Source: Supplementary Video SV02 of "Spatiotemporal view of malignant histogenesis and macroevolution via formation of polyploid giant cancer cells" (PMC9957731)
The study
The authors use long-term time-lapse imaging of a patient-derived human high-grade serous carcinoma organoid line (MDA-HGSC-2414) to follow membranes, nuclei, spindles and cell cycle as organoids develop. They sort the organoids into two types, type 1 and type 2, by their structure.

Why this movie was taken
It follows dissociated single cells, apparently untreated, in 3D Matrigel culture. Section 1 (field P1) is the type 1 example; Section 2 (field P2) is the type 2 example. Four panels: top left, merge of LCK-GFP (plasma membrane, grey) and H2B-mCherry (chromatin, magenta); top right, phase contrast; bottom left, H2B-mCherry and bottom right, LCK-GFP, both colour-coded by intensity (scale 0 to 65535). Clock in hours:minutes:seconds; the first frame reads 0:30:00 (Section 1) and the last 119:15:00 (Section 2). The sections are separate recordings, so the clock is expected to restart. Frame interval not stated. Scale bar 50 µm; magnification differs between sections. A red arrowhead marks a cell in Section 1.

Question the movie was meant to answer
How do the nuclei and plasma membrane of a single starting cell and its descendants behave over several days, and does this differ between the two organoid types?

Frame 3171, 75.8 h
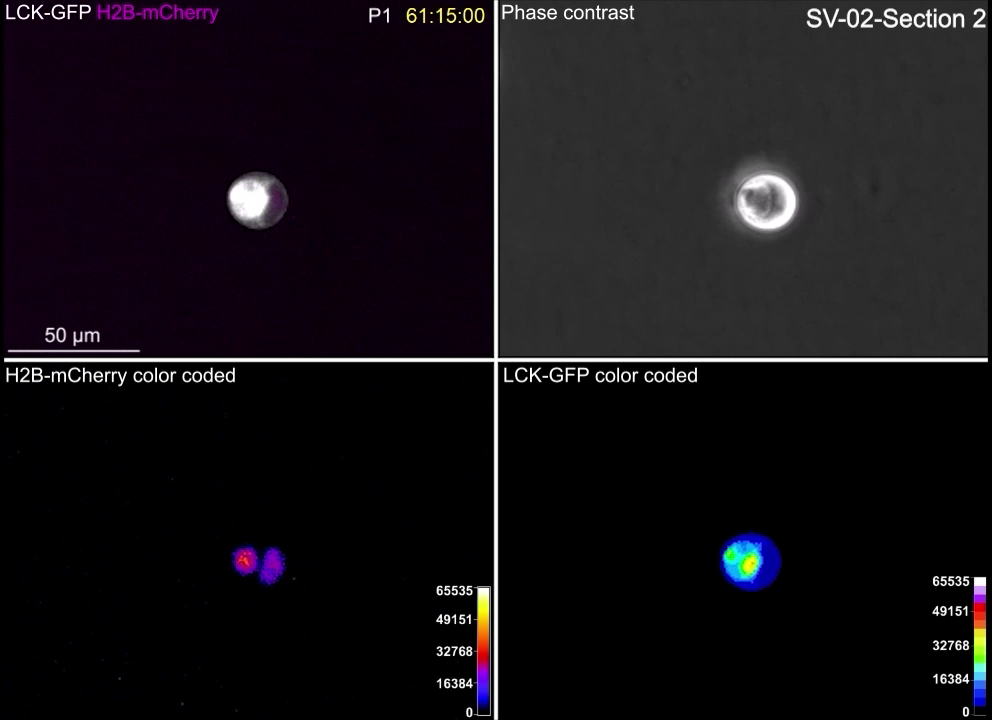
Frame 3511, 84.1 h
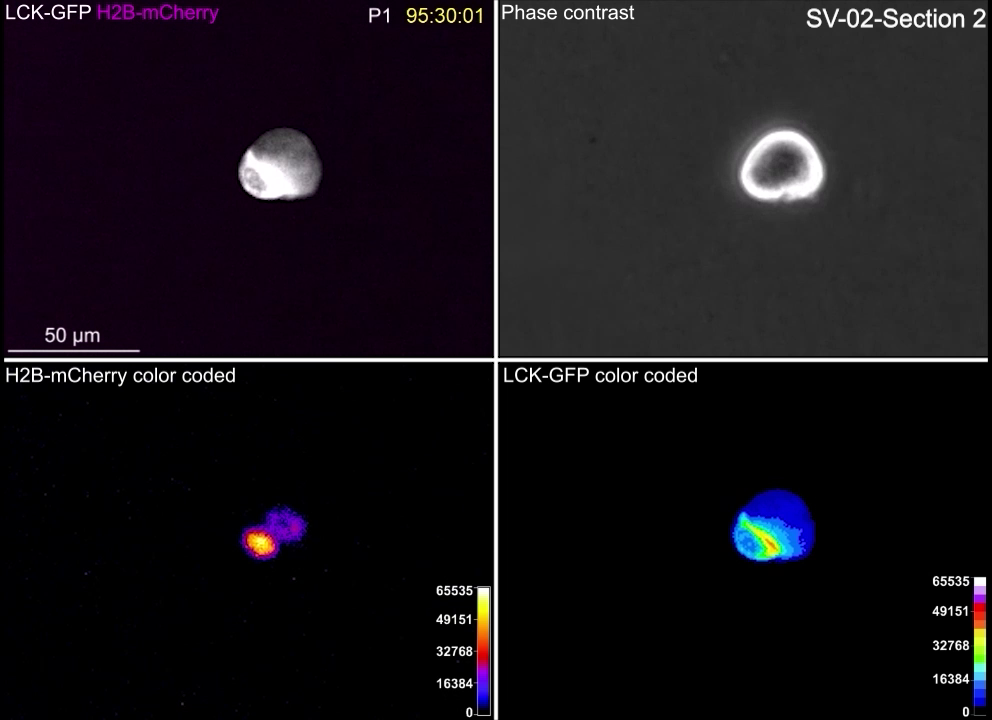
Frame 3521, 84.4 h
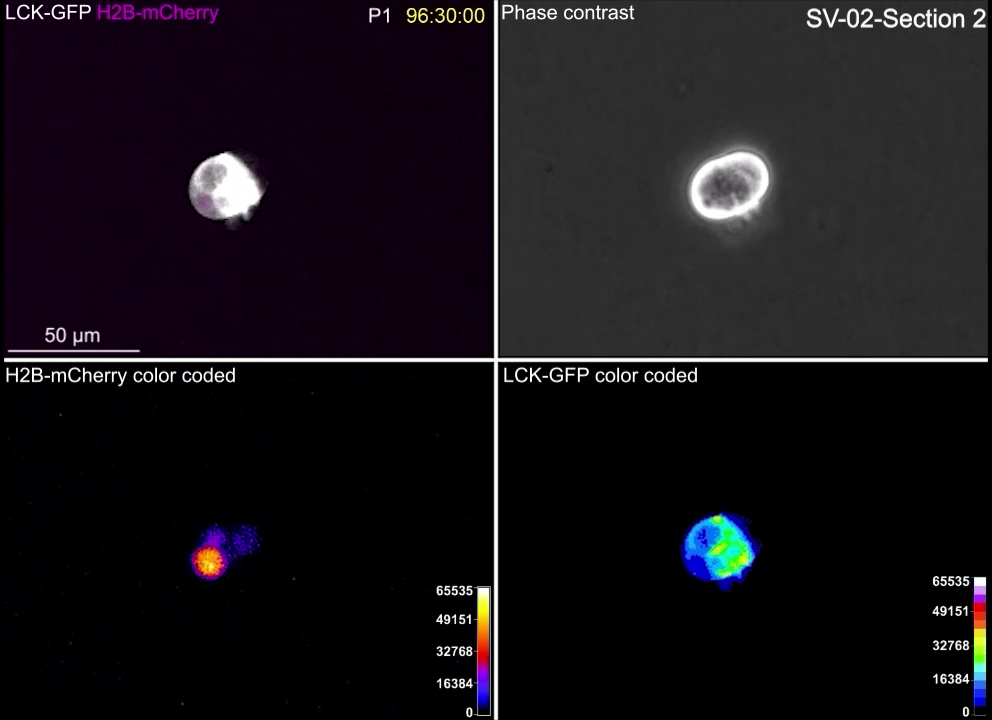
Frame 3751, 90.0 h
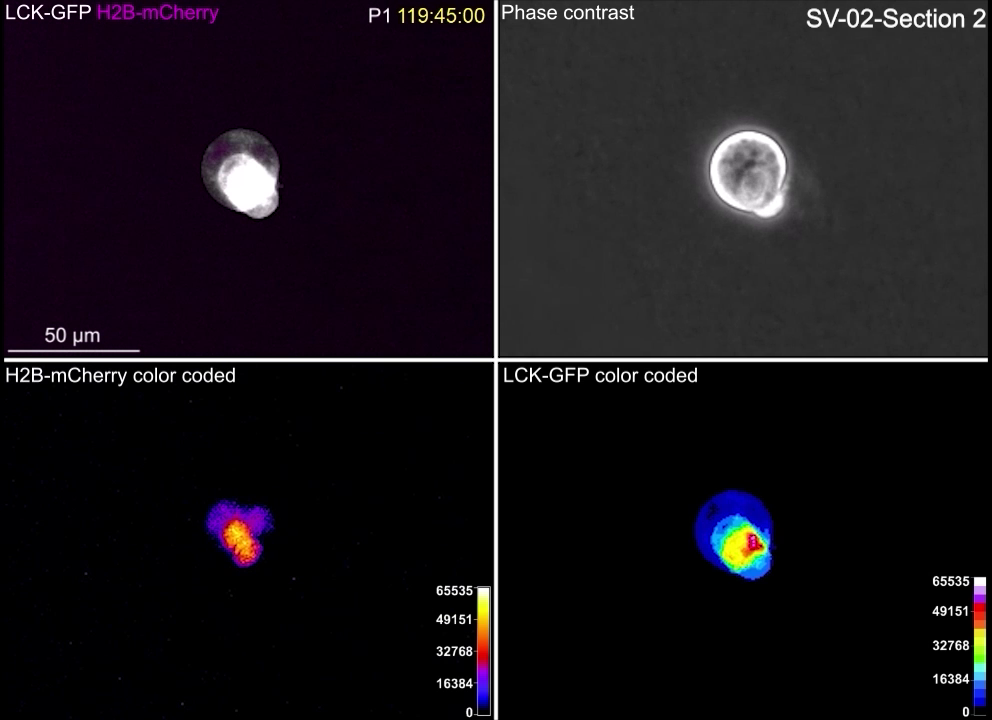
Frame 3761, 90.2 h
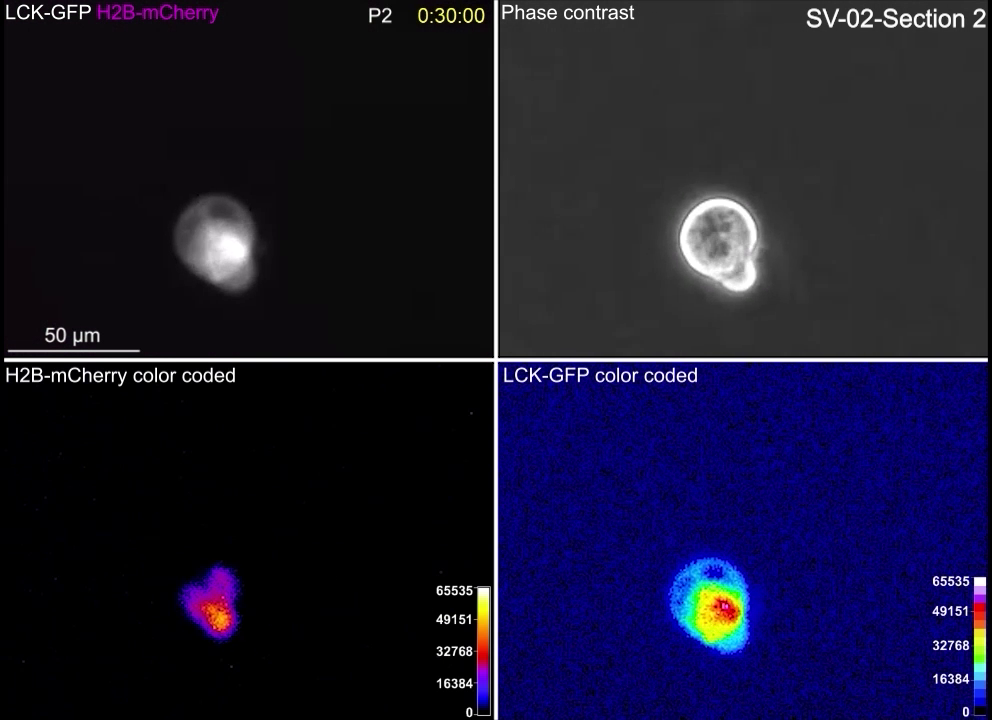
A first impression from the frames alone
A cell repeatedly enters and leaves its sister's concavity at the two-to-three-nucleus stage. Seen: the rich cell is cupped at 61-64 h, partly emerges at 65 h, is cupped again, forms a dumbbell at 71-72 h, and from 73 h sits again as a sharply outlined compartment with the pale nucleus flattened or curved against it. Established: entosis gives a crescent-shaped outer nucleus, and inner cells can escape alive. Inference: reversible engulfment between near relatives in a tiny clone, starting soon after the first division, could generate type 2's one-sided form. Two cells rolling over each other in depth could look the same.

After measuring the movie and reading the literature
Dividing outer cell reshapes around its inner sister
In one young ovarian-cancer organoid, a cell nestled in its sister is displaced when the sister divides without splitting, then bulges out once about seven hours later and settles back, but the movie cannot show whether it was ever fully swallowed.

What could not be tested comes first. Full enclosure needs optical sections. This is wide-field imaging with 3-5 slices, and after 65 h the rich cell keeps a lobe at the surface. Engulfment is therefore inferred, and there is one organoid.

The first reader saw a membrane-rich cell repeatedly go in and out of its pale sister. Three shape changes occur between 54 and 97 h. Two go with division of the pale cell, and one does not visibly do so.

Up to 61 h the pair is nearly a sphere, with the pale nucleus pressed against a sharply bounded rich cell. From 62:15 the pale chromatin condenses; at 65:00 two pale masses lie on opposite sides of the intact rich nucleus; by 66:45 both are on one side. The lobe at 65:00 holds a pale daughter nucleus and is not the rich cell leaving. The paper reports this failed separation and labels the same frame in Fig. 2B.

At 71:15-72:00 the nuclei move from 9.3 to 13.9 µm apart and the rich nucleus shifts to 0.76 of the radius. The membrane patch swaps sides, and all reverses by 73:00. The background match is lost at these frames but returns with small sideways shifts, so a field focus jump does not explain it. Two measurements go the other way: pale chromatin dims at 72:00 as it did on entering mitosis, and both fluorescence totals step up at 73:00. An abortive host mitosis or local rotation remains possible. The pair is then stable for 21 h until the pale cell divides again. At 96:30 the whole field moves too, so that change says little about emergence.

A pale daughter on the far side of the rich cell suggests wrapping, or at least overlying cytoplasm. That the rich cell blocked cleavage is untested: of two pale-cell divisions beside it, one failed and the other is described as giving a separate fecundity cell.

In SV03, one of two viewed host mitoses was followed by a small cell outside and then reabsorbed, identity untraced. No other opened movie gave a dumbbell return, though SV05 and SV06 were only skimmed.

The parts are known. Engulfed cells disturb host division and may escape in mutant-p53 cells; daughters invade sisters in mitotic entosis; retention and escape during host mitosis are filmed in Pals1 mutants. What is left is one quick return between sisters. Confocal stacks with two membrane colours, scoring host divisions with and without an inner sister, would decide it.

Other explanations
(a) Side-by-side or stacked sisters that roll or deform, no engulfment: about 30%. For: projection only; intensity rise at 73 h. Against: the far-side daughter nucleus at 65 h and the reversed patch order with the bleb near its place; overlying cytoplasm could still explain both.

(b) Authors' reading, a membrane pocket capturing nucleus ii within one mother cell: about 15%. For: polarized patch before division. Against: a two-lobed body is seen at 30-33 h while only one nucleus is visible, so lobe, bleb and pocket are not distinguished.

(c) Autonomous repeated entry and exit: under 5%. Only 1 event without a recognised mitosis, and none in 73-94 h.

(d) Focus or drift as the whole cause of the 71-72 h event: under 5%. For: loss of raw background match and brightness step. Against: match restored by small sideways shifts, and all channels change shape together.

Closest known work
Nearest: PMC6076230 (Nat Commun 2018, opened): engulfed cells physically interfere with host division, with failed divisions, multinucleation and tripolar mitosis in mutant-p53 hosts; inner cells escape, divide or die. Differs: A431 cultures, not traced sisters in a clone or organoid.

PMC5505699 (eLife 2017, opened): mitosis-driven entosis including 'one daughter invading the other', and more multinucleated hosts. Differs: adherent lines, Cdc42 loss.

PMC9816111 (Nat Commun 2023, opened): cells engulfed, retained (57%) or escaping (19%) during host mitosis, with cytokinesis defects. Differs: mouse neural progenitors.

PMC9957731 (source, opened): same organoid and same failed division; no dumbbell return in the parts read.

PMC9102690 and PMC7563411 (reviews, opened): release of inner cells and host cytokinesis failure are established. Krajcovic 2011 not available.

Left as new: 1 excursion followed by return within about 2 h, between sisters in one clone. Not found in the searches made, which were short.

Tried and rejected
Repeated emergence: rejected; 2 of 3 shape changes go with host mitosis, and 73-94 h is stable. Field focus jump at 71-72 h: tested and not supported, after a first measure had pointed towards it. The 96:30 change is not used as evidence of emergence because the field moved. Rigid rotation or local depth change of the organoid: disfavoured by bleb and patch order, not excluded. Two-nucleus clustering is unreliable at 63-65:45 and 96:30, and its rich/pale labels may swap before about 60 h, when the nuclei are equally bright; those offsets were not used. A check printed nothing (rerun as 19); a check opened an unrelated paper by a wrong id.

